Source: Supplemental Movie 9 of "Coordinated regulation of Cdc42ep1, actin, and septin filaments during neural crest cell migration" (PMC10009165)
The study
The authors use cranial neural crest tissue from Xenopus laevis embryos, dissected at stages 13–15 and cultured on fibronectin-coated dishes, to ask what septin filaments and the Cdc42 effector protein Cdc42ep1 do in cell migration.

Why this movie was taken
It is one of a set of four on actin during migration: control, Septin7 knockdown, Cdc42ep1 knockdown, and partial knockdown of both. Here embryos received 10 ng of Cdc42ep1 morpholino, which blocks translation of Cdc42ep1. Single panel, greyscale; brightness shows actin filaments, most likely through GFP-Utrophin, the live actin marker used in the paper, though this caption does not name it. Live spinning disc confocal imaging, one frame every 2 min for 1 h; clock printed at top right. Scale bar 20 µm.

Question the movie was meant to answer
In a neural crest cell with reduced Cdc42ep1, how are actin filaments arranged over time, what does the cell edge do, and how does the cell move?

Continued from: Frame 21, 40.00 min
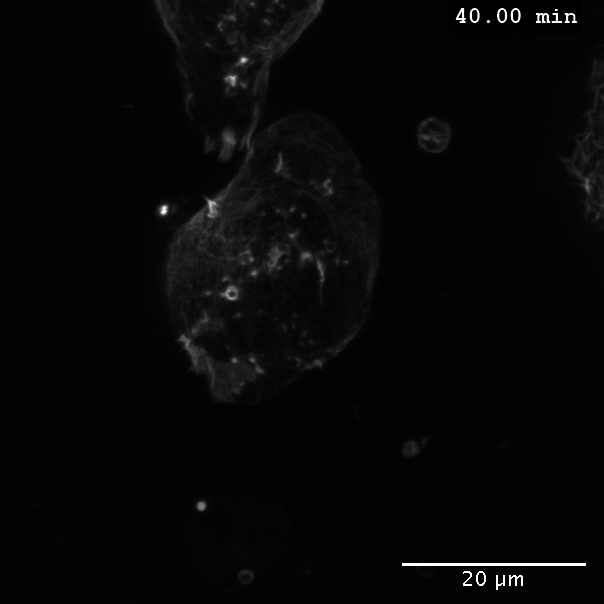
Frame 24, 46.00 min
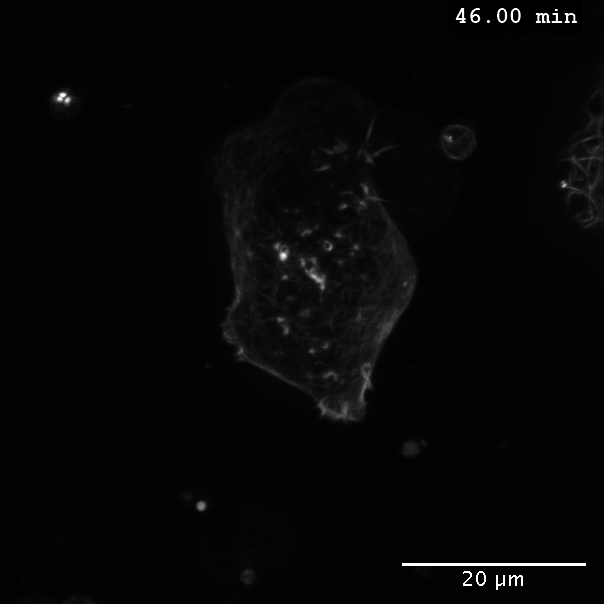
The cell has moved away from its neighbour sideways, then stretched into a long, tapered shape by squeezing one flank while lobes swell elsewhere. Within 2 min of contact the neighbour's tip withdrew about 8 µm, and it then left the field. The cell's facing flank quickly built a taut F-actin cable with a bright knot, probably contractile, and drew in by about 6 µm overall before the cable dissolved into soft mesh. This again suits contact repulsion, but the cell later expanded back toward the neighbour's former place.

As the cable formed, a faint lobe ballooned about 5 µm from the opposite flank, leaving ragged actin at its base. That flank has since partly drawn back and gained a fine mesh, as expected of re-lined blebs. Upper lobes remain almost bare beyond splayed bundles, probably old cortex or filopodia. The lower end has narrowed to a spiky tip, perhaps an adherent tail.

The short central bundle stayed within about 1 µm of its place throughout, strengthening the case for anchorage.

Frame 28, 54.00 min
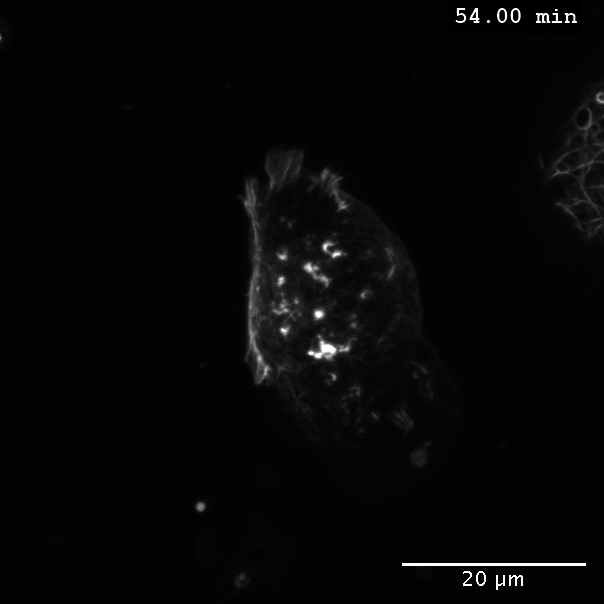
The cell has alternated between squeezing one flank and ballooning from the opposite side, a rapid to-and-fro with little sustained crawling. First its upper lobes collapsed by about 8 µm, leaving thin spikes outside, as a faint lobe swelled opposite a dense actin band. By 52 min most of that band had broken up, a meshed lobe bulged 5-6 µm from the same flank, and the opposite lobe withdrew about 7 µm. The flank has now snapped back by about 7 µm behind a rebuilt F-actin cable over 20 µm long, while a new, nearly bare lobe extends 5-6 µm at the far lower side.

This pairing supports contraction driving blebs through weak cortex, although pressure and myosin are unmeasured. The upper actin tufts reach about 2 µm past the lobe seen at 52 min, so they may have extended actively or mark brief expansion between frames.

The central bundle stayed put throughout, and a second clump brightened in place, perhaps both anchored. The 46-min spiky tip vanished within 2 min, so any adhesion there was brief.

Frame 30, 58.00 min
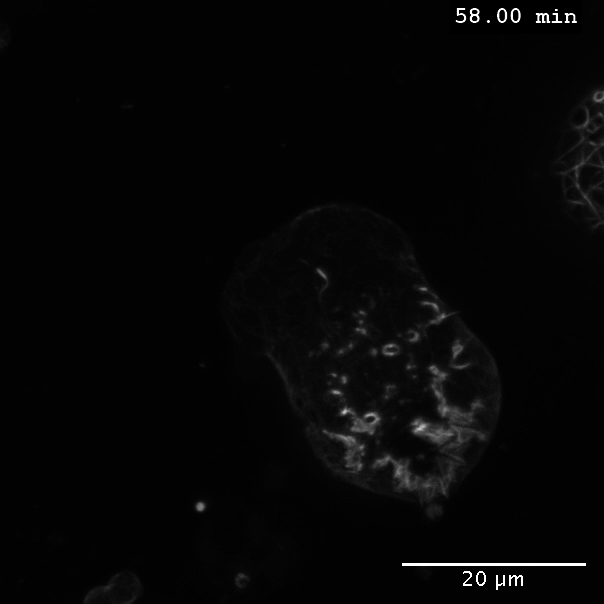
The cell has let its flank cable go and switched its expansion twice in 4 min. By 56 min the cable had become a softly meshed margin bulging about 2 µm outward, the upper tufts had vanished and the lower lobe had withdrawn roughly 5 µm. A rounded, almost bare lobe about 8 µm long swelled from the far flank, beside bundles splayed along the old margin, again favouring a bleb.

The lower margin has since pushed back out by about 5 µm, and the side lobe has merged into that end. Torn-looking F-actin sheets and short bundles now fill it, some reaching well past the 56-min edge. This is more than displaced cortex easily explains, so new assembly is likely, perhaps at adhesions. A small round body moved about 6 µm outward with this margin, so it is probably stuck to the cell.

The second bright clump held its place until 56 min, then disappeared, so any anchorage there was temporary. The fixed fibre's site, by contrast, still carries a short bundle while the actin around it has cleared. Rings about 1.5 µm wide again dot the interior, perhaps around vesicles.

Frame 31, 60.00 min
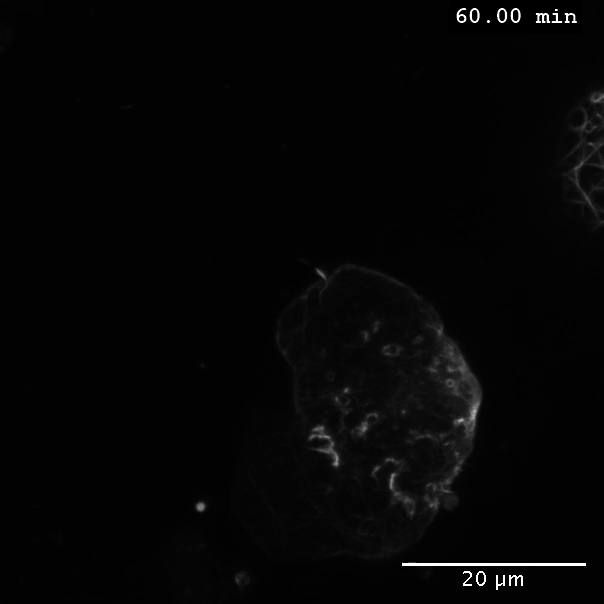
The cell ends the hour with another reversal, drawing in its upper end while a very faint lobe balloons up to about 10 µm past its lower margin. The upper margin withdrew about 6-7 µm and gained a thin, continuous actin rim, with a small rounded bulge beside it. The side flank drew in about 2 µm as diffuse F-actin built a crescent there, probably contractile cortex.

Most torn-looking actin sheets at the lower end have dissolved. Bright curved remnants stayed inside the old footprint at the new lobe's base, favouring a bleb past old cortex.

The retreating edge has reached the fixed fibre, which again pokes out across the margin. It lies within about 1 µm of where the thin process stood at the start, with the same kinked side-branch, so one site has stayed attached to the substrate while the cell passed over it repeatedly. Two interior rings also stayed put, so freely moving vesicles now look less likely than structures tied to the adherent surface.

No front lasted through the hour, but only the control can link this to reduced Cdc42ep1.

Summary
A spread cell keeps internal pressure in check with actin cortex and contractile bundles, which pull on adhesions to move it. This cell used that machinery in cycles. F-actin gathered into a crescent or cable on one flank, that margin drew in, and a smooth, actin-poor lobe swelled elsewhere. The old cortex often stayed at the lobe's base while a fine mesh lined the new membrane, which suggests blebbing driven by contraction, though myosin, pressure and membrane were not labelled.

The cell had no clear front at 0 min, then advanced by this cycle from 6 to 14 min, with a flank cable and large lobe at 14. After collapsing at 18, it built a spiky crescent at 24, touched its neighbour near 26 and separated by 28. It condensed a dense actin knot at 38, lost it by 40, and kept alternating until 60 min. Its outline centre was about 27–29 µm from the start at 22–24 min but came back. Over the hour it covered roughly 125 µm of path and ended only about 6 µm away.

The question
The movie answers the descriptive question fairly clearly, for one cell. F-actin shifts within minutes between flank bundles (14, 24, 38, 54 min), fine cortical mesh (18 min) and scattered curved pieces and rings (22, 60 min). No long straight stress fibre crosses the body at any time. The edge mainly swells as smooth lobes and retracts, sometimes leaving spikes (24 min); no lamellipodium with a dense actin band persists.

The companion control cell looks very different. Long stress fibres cross it, pointed actin-rich corners persist, and its outline changes by about 9% of its area per 2 min, against about 40% here. Its path of roughly 27 µm gave about 24 µm net, though it partly leaves the field. The Septin7 and double-knockdown cells change by under 20% and keep parallel bundles, with some lobes in the Septin7 cell. This fits reduced Cdc42ep1 weakening stable bundles and adhesion. Cdc42ep proteins generally promote septin-dependent stress fibres, but in kidney epithelial cells Cdc42ep1 instead limits contractility (PMC11698036).

One cell per condition cannot prove the cause. That needs more cells, rescue and proof of knockdown. Two-minute sampling adds doubt: typical blebs expand in 10–30 s and retract in 1–2 min (PMC4632591), so bleb versus thin sheet stays partly open.

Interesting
1. The thin actin fibre outside the cell at 0 min stays within about 1 µm of its place all hour, bare or covered. While bare it kept nearly constant brightness at 0, 2 and 22 min, and actin brightened there under the cell (28, 36 min). It is either a lasting attached remnant or a substrate feature that organises actin at each crossing. I am confident of the position, not the cause. Imaging labelled fibronectin, paxillin and membrane would test this.

2. Actin rings of 1–1.5 µm recur here and in the neighbour, and two held still from 58 to 60 min. A few similar rings occur in the Septin7-knockdown cell, so they are not unique to this treatment. They could be podosome-like adhesions, coated vesicles or curved bundles. Confidence in any one is low. Septin7, vinculin and dextran uptake, imaged in TIRF, could separate them.

3. The neighbour withdrew within 2 min of both contacts (26–28 and 40–42 min). In normal neural crest, adhesions near a contact start to disassemble within about 30 s (PMC5988567), so contact repulsion may survive here, but frequent spontaneous reversals make this weak evidence. Many collisions should be compared with isolated cells and controls, with and without N-cadherin blocking.

